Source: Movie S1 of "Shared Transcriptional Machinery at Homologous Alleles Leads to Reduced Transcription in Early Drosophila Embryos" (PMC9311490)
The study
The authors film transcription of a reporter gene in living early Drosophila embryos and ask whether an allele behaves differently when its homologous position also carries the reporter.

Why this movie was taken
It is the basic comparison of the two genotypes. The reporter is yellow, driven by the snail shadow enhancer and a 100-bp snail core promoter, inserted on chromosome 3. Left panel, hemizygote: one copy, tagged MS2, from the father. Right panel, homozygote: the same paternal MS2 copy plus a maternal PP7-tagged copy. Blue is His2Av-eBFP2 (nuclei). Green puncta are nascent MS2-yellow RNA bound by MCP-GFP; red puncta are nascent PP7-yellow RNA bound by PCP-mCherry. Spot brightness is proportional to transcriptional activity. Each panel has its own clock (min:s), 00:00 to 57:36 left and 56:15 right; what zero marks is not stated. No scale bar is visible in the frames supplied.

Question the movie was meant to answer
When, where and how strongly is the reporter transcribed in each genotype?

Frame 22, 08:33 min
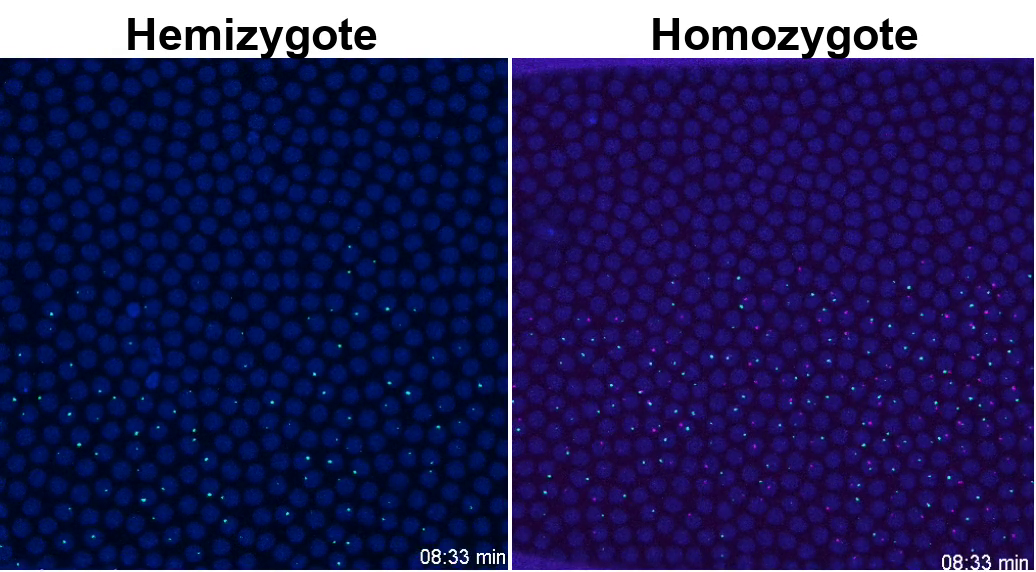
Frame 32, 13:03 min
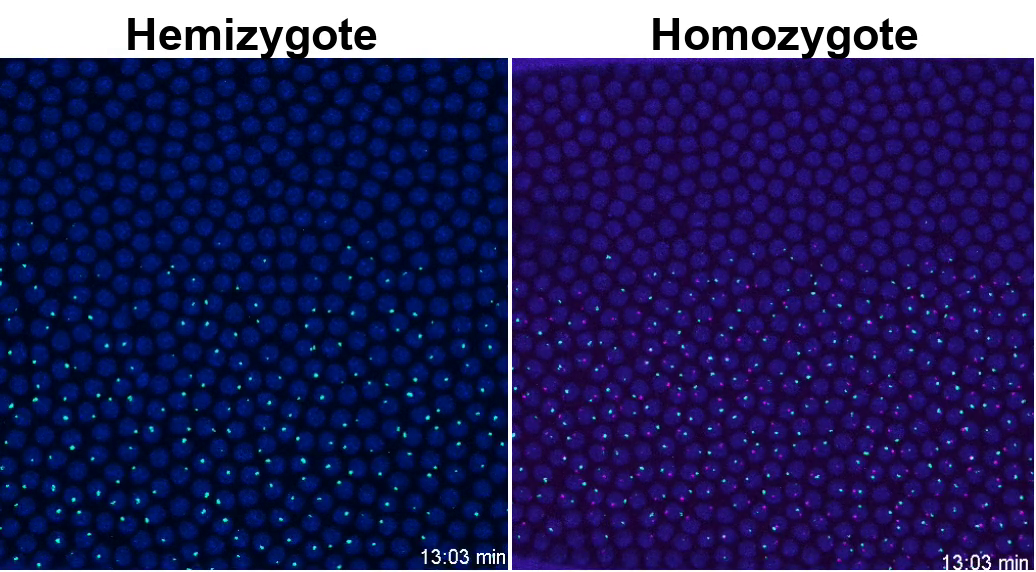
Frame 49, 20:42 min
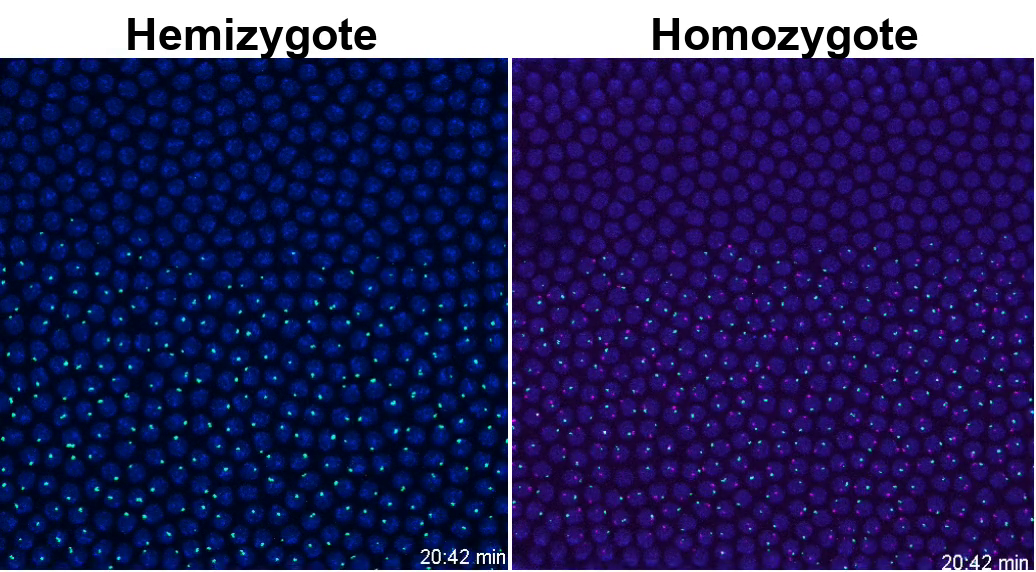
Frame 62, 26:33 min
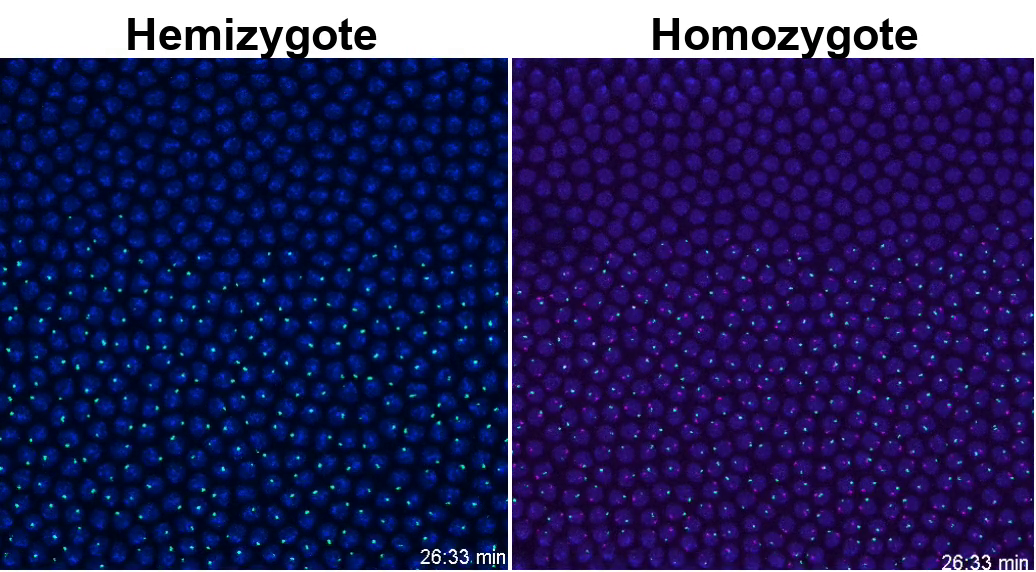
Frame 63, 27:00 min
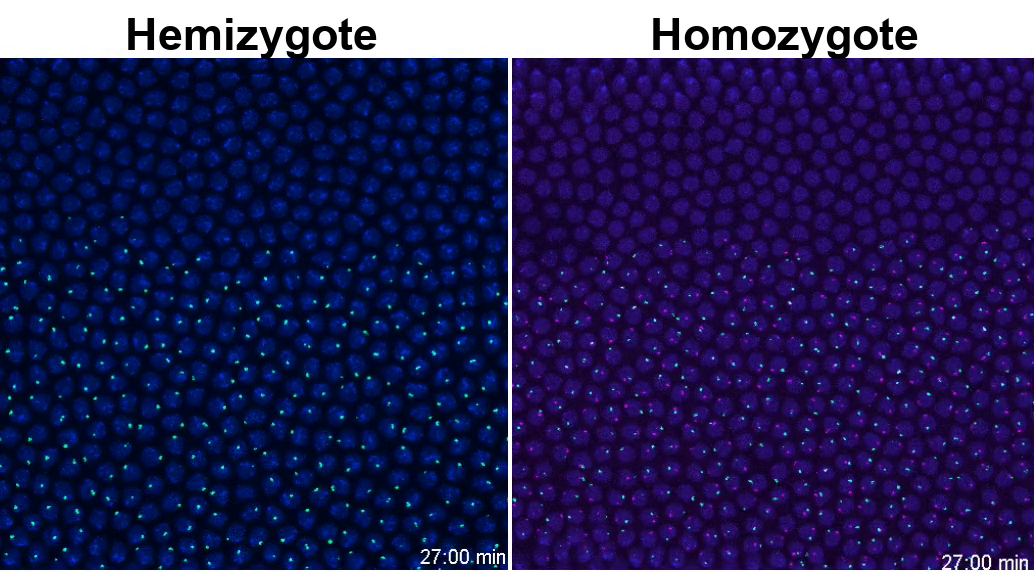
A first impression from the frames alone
MS2 output per allele starts equal, then diverges, and the homozygote peaks minutes earlier. Seen: detectable MS2 puncta are about equally bright near 08:00. The hemizygote's are about 1.25 times brighter at 13:03 and about 1.7 times at 20:42, and stay about 1.5-1.65 times brighter through 44:33. The homozygote peaks near 13:30 and the hemizygote near 21:00, a much larger offset than the roughly one- to two-frame difference in anaphase and onset. Both embryos recruit nuclei in a similar domain and at a similar pace. Inference: a second active homologue may limit how far polymerase loading can rise without affecting whether or where an allele starts, as expected if alleles share a limiting factor or activator hub that only runs short once both are loaded. A fixed display factor would not produce a gap that grows from zero.

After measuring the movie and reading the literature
Two gene copies: per-copy output diverges later
In one fly embryo with two copies of a reporter gene, the tracked copy starts about as brightly as in one embryo with a single copy but levels off lower, as the source paper already plots; within this two-copy embryo the tracked copy was not dimmer when the other copy was visibly active.

The movie compares one paternal MS2 reporter in one embryo without, and one with, a PP7 copy on the homologue. The reader saw equal early brightness, then divergence, with the homozygote peaking minutes sooner.

First, what came out against the finding. No second movie exists, so genotype and embryo cannot be separated here. A shared detection threshold makes onset brightness look equal even if two datasets differ only by gain: dimming the hemizygote's own traces by 0.72 produces such a false rise, over in about 2 min. Equality at the start is therefore unproven. The peak offset is weak: the hemizygote sits within 5% of maximum from 13.5 to 25 min, and peak intervals for the all-active mean overlap.

The divergence itself is in the pixels. The hemi/homo amplitude ratio is 1.03 at 7.6 min, 1.18 at 13, 1.37 at 20 and 1.60 at 44.6. Aligned to each nucleus's own onset (205 v 272 nuclei) it goes from 1.01 to 1.15 at 2.7 min and 1.36 at 8 min, and it appears in all three onset classes. Only 1 of 291 homozygote nuclei has a plateau above the hemizygote median. Linear, power and quantile-remapped display curves do not remove the difference in shape, though panel backgrounds differ and the size is uncertain.

The source paper reports this. Its Fig 3F and text describe comparable early NC14 and a growing later difference, in 4 and 10 embryos measured on raw data; Fig 2D shows overlapping rises, then separation. Its two averages peak at similar times. It proposes a Pol II/PIC hub and finds no dependence on allele distance.

The reader's mechanism predicts that MS2 suffers when PP7 is active. In this homozygote MS2 was lower with PP7 on in 114 of 244 nuclei, and by 26% or more in 11; an injected 26% loss reads -0.294 against the real +0.006. With sustained on/off periods it was lower in 79 of 194, against 171 of 194 after injection. At PP7 onset it fell in 49 of 109. Counting MS2-off frames, MS2 was higher with PP7 on (+0.188), so shared activation, or shared focus, may mask a small cost, and undetected PP7 remains possible.

Seen: divergence, and no visible PP7-linked loss, in one embryo. Untested: the cause. A standing effect of the homologue is an inference that fits the paper's Enhancer Only and Promoter Only constructs. Waymack 2020 saw slight negative covariance between Kruppel alleles, so nothing wider is claimed.

Verdict: real divergence, already published; peak offset overstated; competition needing both alleles visibly loaded not supported. Only the within-nucleus test is left as new.

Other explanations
1. Display or gain difference between two embryos. For: histograms of Movie 1 were adjusted; background ratio 1.27 or more. Against: linear, power and quantile-remap curves leave a shape difference; paper's raw replicated data diverge. About 0.08 as whole cause; probably contributes to size.
2. Focus, depth or bleaching drift in the homozygote. For: step at frame 46, falling background. Against: ratio 1.35-1.39 before the step. About 0.05 as main cause; may enlarge the late ratio.
3. Later recruitment or age. For: homozygote about 1 min ahead. Against: divergence in all three onset classes. Below 0.05.
4. Moment-to-moment competition with visible PP7 transcription. For: the genotype difference; Waymack 2020's slight negative covariance. Against: checks. Not excluded: sub-threshold PP7, slow factor release, or shared activation masking a small cost. About 0.10.
5. MCP-GFP depletion. Against: one MS2 allele in each genotype; PP7 binds PCP (established). Below 0.03.

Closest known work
PMC9311490 (source, opened): nearest; has the divergence, hub proposal and distance independence. Left as new: only the PP7-conditional test within nuclei, in one embryo.
PMC7556877 (Waymack 2020, passages opened): Kruppel reporters; a small negative covariance between two alleles in one nucleus, nuclei showing it commonest at the edges, read as competition for a limiting factor. Mine differs in gene, in two-colour labelling and in sign: detrended within-nucleus correlation +0.031 +/- 0.014, negative in 113 of 256 nuclei.
Waymack 2021 is cited by the source (TF-site arrays on the homologue reduce a Kruppel reporter); not found in search and not opened.
PMC10153294 (abstract opening only): single-allele transcription rates in fly embryos; not opened.

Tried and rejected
- Two analyses returned no output, presumably the time limit; one script stopped part-way on a type error and was rerun complete.
- Raw counts of green peaks in the homozygote include PP7 bleed (about 0.25-0.3 of red) and denser nuclei (22 v 18 per 10,000 px2); replaced by one colour-tested peak per tracked nucleus.
- First PP7-onset control badly matched (50 v 80); replaced by matched controls with an injected drop. In those controls MS2 declined (77.0 to 69.7), so +10.5 overstates any gain; the unmatched change is +2.5.
- My earlier within-nucleus correlation +0.17 was mostly shared time trend: detrended +0.031 +/- 0.014.
- Against simple independence: counting MS2-off frames as zero, MS2 is higher in sustained PP7-on periods (+0.188 +/- 0.019, lower in 53 of 214). Shared activation, focus or tracking loss could cause this and could hide a small competitive cost.
- Fixed factor, power curves and quantile remap: rejected for shape. Distance dependence: none.

